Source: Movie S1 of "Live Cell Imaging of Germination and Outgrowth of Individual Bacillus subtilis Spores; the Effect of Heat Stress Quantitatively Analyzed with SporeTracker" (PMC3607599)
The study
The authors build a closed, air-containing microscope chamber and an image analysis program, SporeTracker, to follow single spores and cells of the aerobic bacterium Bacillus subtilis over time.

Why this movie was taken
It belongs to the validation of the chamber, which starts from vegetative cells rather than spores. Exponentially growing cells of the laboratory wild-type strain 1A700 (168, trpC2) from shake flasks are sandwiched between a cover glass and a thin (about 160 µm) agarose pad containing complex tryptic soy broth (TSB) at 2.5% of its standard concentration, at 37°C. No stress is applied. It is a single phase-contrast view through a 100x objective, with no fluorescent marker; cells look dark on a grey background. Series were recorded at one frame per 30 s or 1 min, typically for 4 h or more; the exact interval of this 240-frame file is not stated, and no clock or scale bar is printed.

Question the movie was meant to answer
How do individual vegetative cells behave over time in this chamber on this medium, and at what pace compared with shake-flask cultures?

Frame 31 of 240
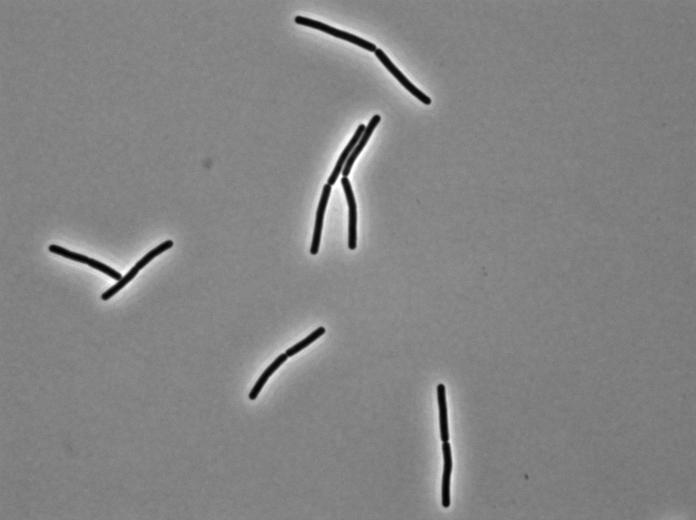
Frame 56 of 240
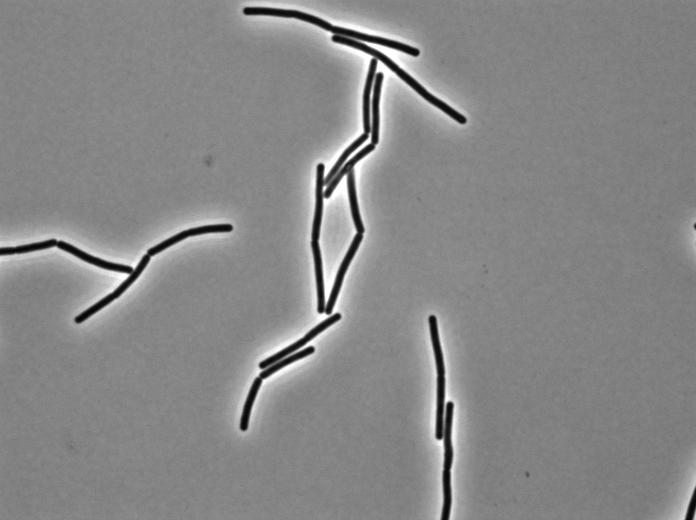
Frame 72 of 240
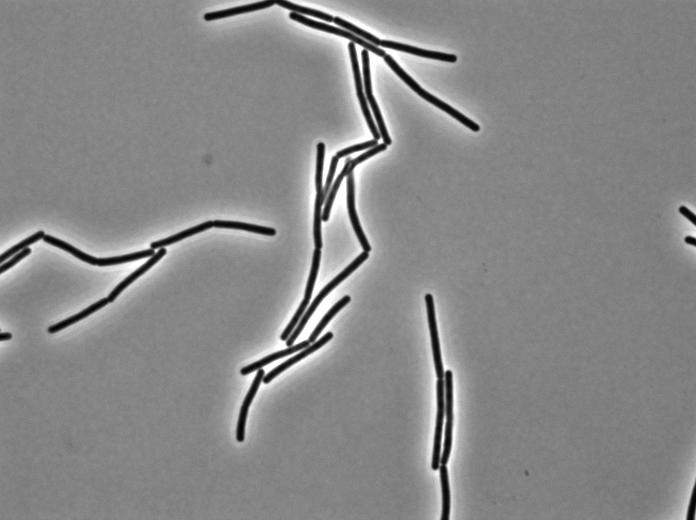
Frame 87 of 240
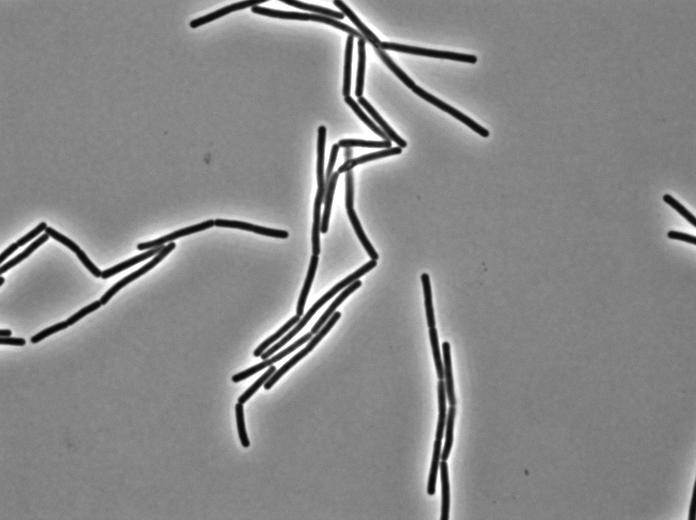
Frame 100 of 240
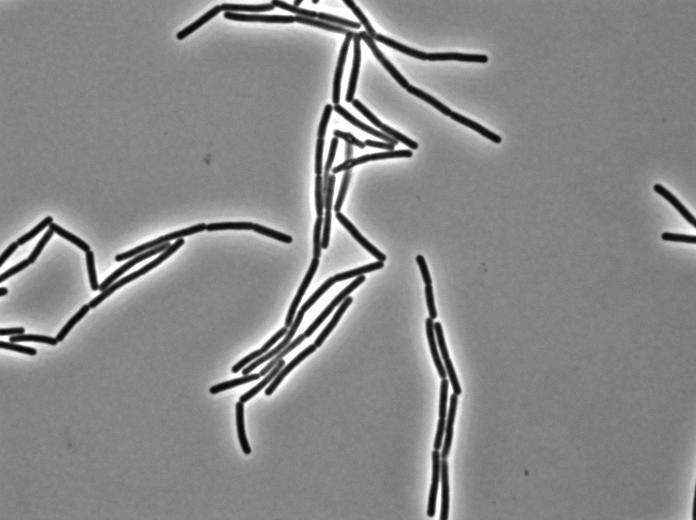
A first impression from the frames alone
Delay from visible hinge to pole release may stay near 20-30 frames while growth slows several-fold. Seen coarsely: early joints usually bend about 20-30 frames before their poles slip free (top lineage bent by about frame 7, released by about 38; the left member of the central pair took longer). Much later, in slow growth, the V's right-arm joint is bent by frame 100 and released by about 130, and the top lineage's lower right-arm joint is bent by about 100 and released by about 117. Doubling time had risen from about 24 to 50-80 frames. If this holds, septal wall cleavage runs on its own clock (inference: autolysin kinetics) rather than scaling with the cell cycle. That alone would turn chains into single rods as growth slows, with no separate separation programme. Established: B. subtilis separates daughters with autolysins such as LytF and LytE. The sample is small and read from sparse frames, and some late hinges persist much longer.

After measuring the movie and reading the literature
Bend-to-release delay varies too much for a clock
In one movie, only 5 of 12 bent joints that parted did so 20-30 minutes after bending; the rest took 7 to 53 minutes and four other joints parted without a clear bend, so the delay cannot be read as a fixed internal clock.

Bacillus subtilis closes a septum first and splits the wall later, so sisters stay joined, often bend at the joint, then slip apart. The first reader proposed that bend to slip stays at 20-30 frames while growth slows, and that wall cleavage therefore keeps its own time.

What cannot be tested here comes first: the septum is invisible in phase contrast and there are no autolysin mutants, so no mechanism is shown.

I timed groove, bend and slip for 16 joints at full frame rate and five late ones by eye. The slowdown is real: local doubling goes from 22-25 frames to 46-82. One quoted late example holds (V right arm, 101 to 126). The other joins two neighbours: one bends and releases at 122, the other releases at 109-114 without bending.

Of 12 joints that bent and released, 5 took 20-30 frames; the range is 7-53. Four of the 16 traced joints released without a clear bend. In the reader's favour, completed bent joints have similar medians, 20 early and 25 late (p=0.14). Adding three unreleased or ambiguous joints gives 20 and 32 (p=0.034). Divided by doubling time the delay is 0.84 and 0.70 (p=0.44), so proportional lengthening, the reader's own refuting outcome, is not excluded.

Measured from the groove, medians are 18 and 32 frames (p=0.012, n=7 and 14), but this fades to p=0.105 without eye-scored joints and 0.27 without ambiguous ones. Lengthening is suggestive only. Among late joints, delay does not follow doubling time (n=7).

In MOPS medium 6 of 6 joints went from groove to slip in 2-11 frames although growth was slower than in early TSB. It is one movie with shorter cells, and it relies on 1 min per frame. LB joints had formed before recording.

The likeliest reading (about 60%) is that the delay mixes wall resolution with a slip pushed by growth and neighbours. That is inference. A noisy growth-independent delay and scaling with the cell cycle each remain possible (about 15%).

The nearest opened paper shows septal constriction in B. subtilis slowing up to 2.18-fold with growth (PMC8079713); another warns that phase contrast often cannot date division (PMC13599486). The source text, Fig 1, Fig 3 and Table 1 report no joint timing. The fixed-clock claim should be dropped; little new is left.

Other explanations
(1) Growth-independent but noisy wall-splitting delay (reader's idea, loosened), about 15%. For: completed medians 20 and 25, p=0.14; groove-to-release over doubling time falls late, p=0.052. Against: with censored joints the bend delay lengthens (p=0.034); MOPS groove delays are 2-11 frames; 5 of 12 in the stated window.
(2) Delay scales with the cell cycle, about 15%. For: bend delay over doubling time 0.84 and 0.70, p=0.44, the reader's own refuting outcome not excluded. Against: no correlation within late joints (n=7); MOPS is shorter despite slower growth.
(3) Scoring artefact from crowding, halo or threshold as main cause of the early-late difference, about 10%. For: the groove result loses significance without eye-scored joints. Against: open-field joints K1, K2, L, S and S2 still differ widely.
Separately, selection by the reader (only bent and released joints, and two merged into one) accounts for why 20-30 frames looked constant; this fits any of the above.

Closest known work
Nearest: PMC8079713 (opened by passages). B. subtilis septal constriction takes 15.3 min in fast growth and up to 2.18-fold longer in slow growth. Same: timing of a division step against growth rate. Differs: septum closure, not pole release.
PMC13599486 (opened by passages): separation is a conditional later step, and phase contrast often cannot tell if or when division occurred. Same caveat; no release delay in the passages read.
PMC4999543 (opened by passages): B. subtilis separates gradually and symmetrically over minutes, unlike hinged millisecond snapping. No growth-rate comparison in the passages read.
PMC6533293 (abstract only): growth stress and friction buckle B. subtilis chains.
Left as new: only per-joint delay numbers from one TSB and one MOPS movie.

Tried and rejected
Bend as clock start: J1 begins at frame 4 (10 deg) or 12 (15 deg); a weak curvature line leads to K1's site from about frame 33, over 60 frames before its groove. Groove as clock start: J2's onset at frame 12 is weak; raising the threshold to 20 shifts delays to 0-30. Lengthening as a firm result: rejected, fails without eye-scored joints for groove. Fixed growth strain as trigger: fold extension about 1.3-3.0 early, 1.2-1.7 late (inference). Drift or repeated frames: none. Long late rod at upper right: no visible septa, not scored.

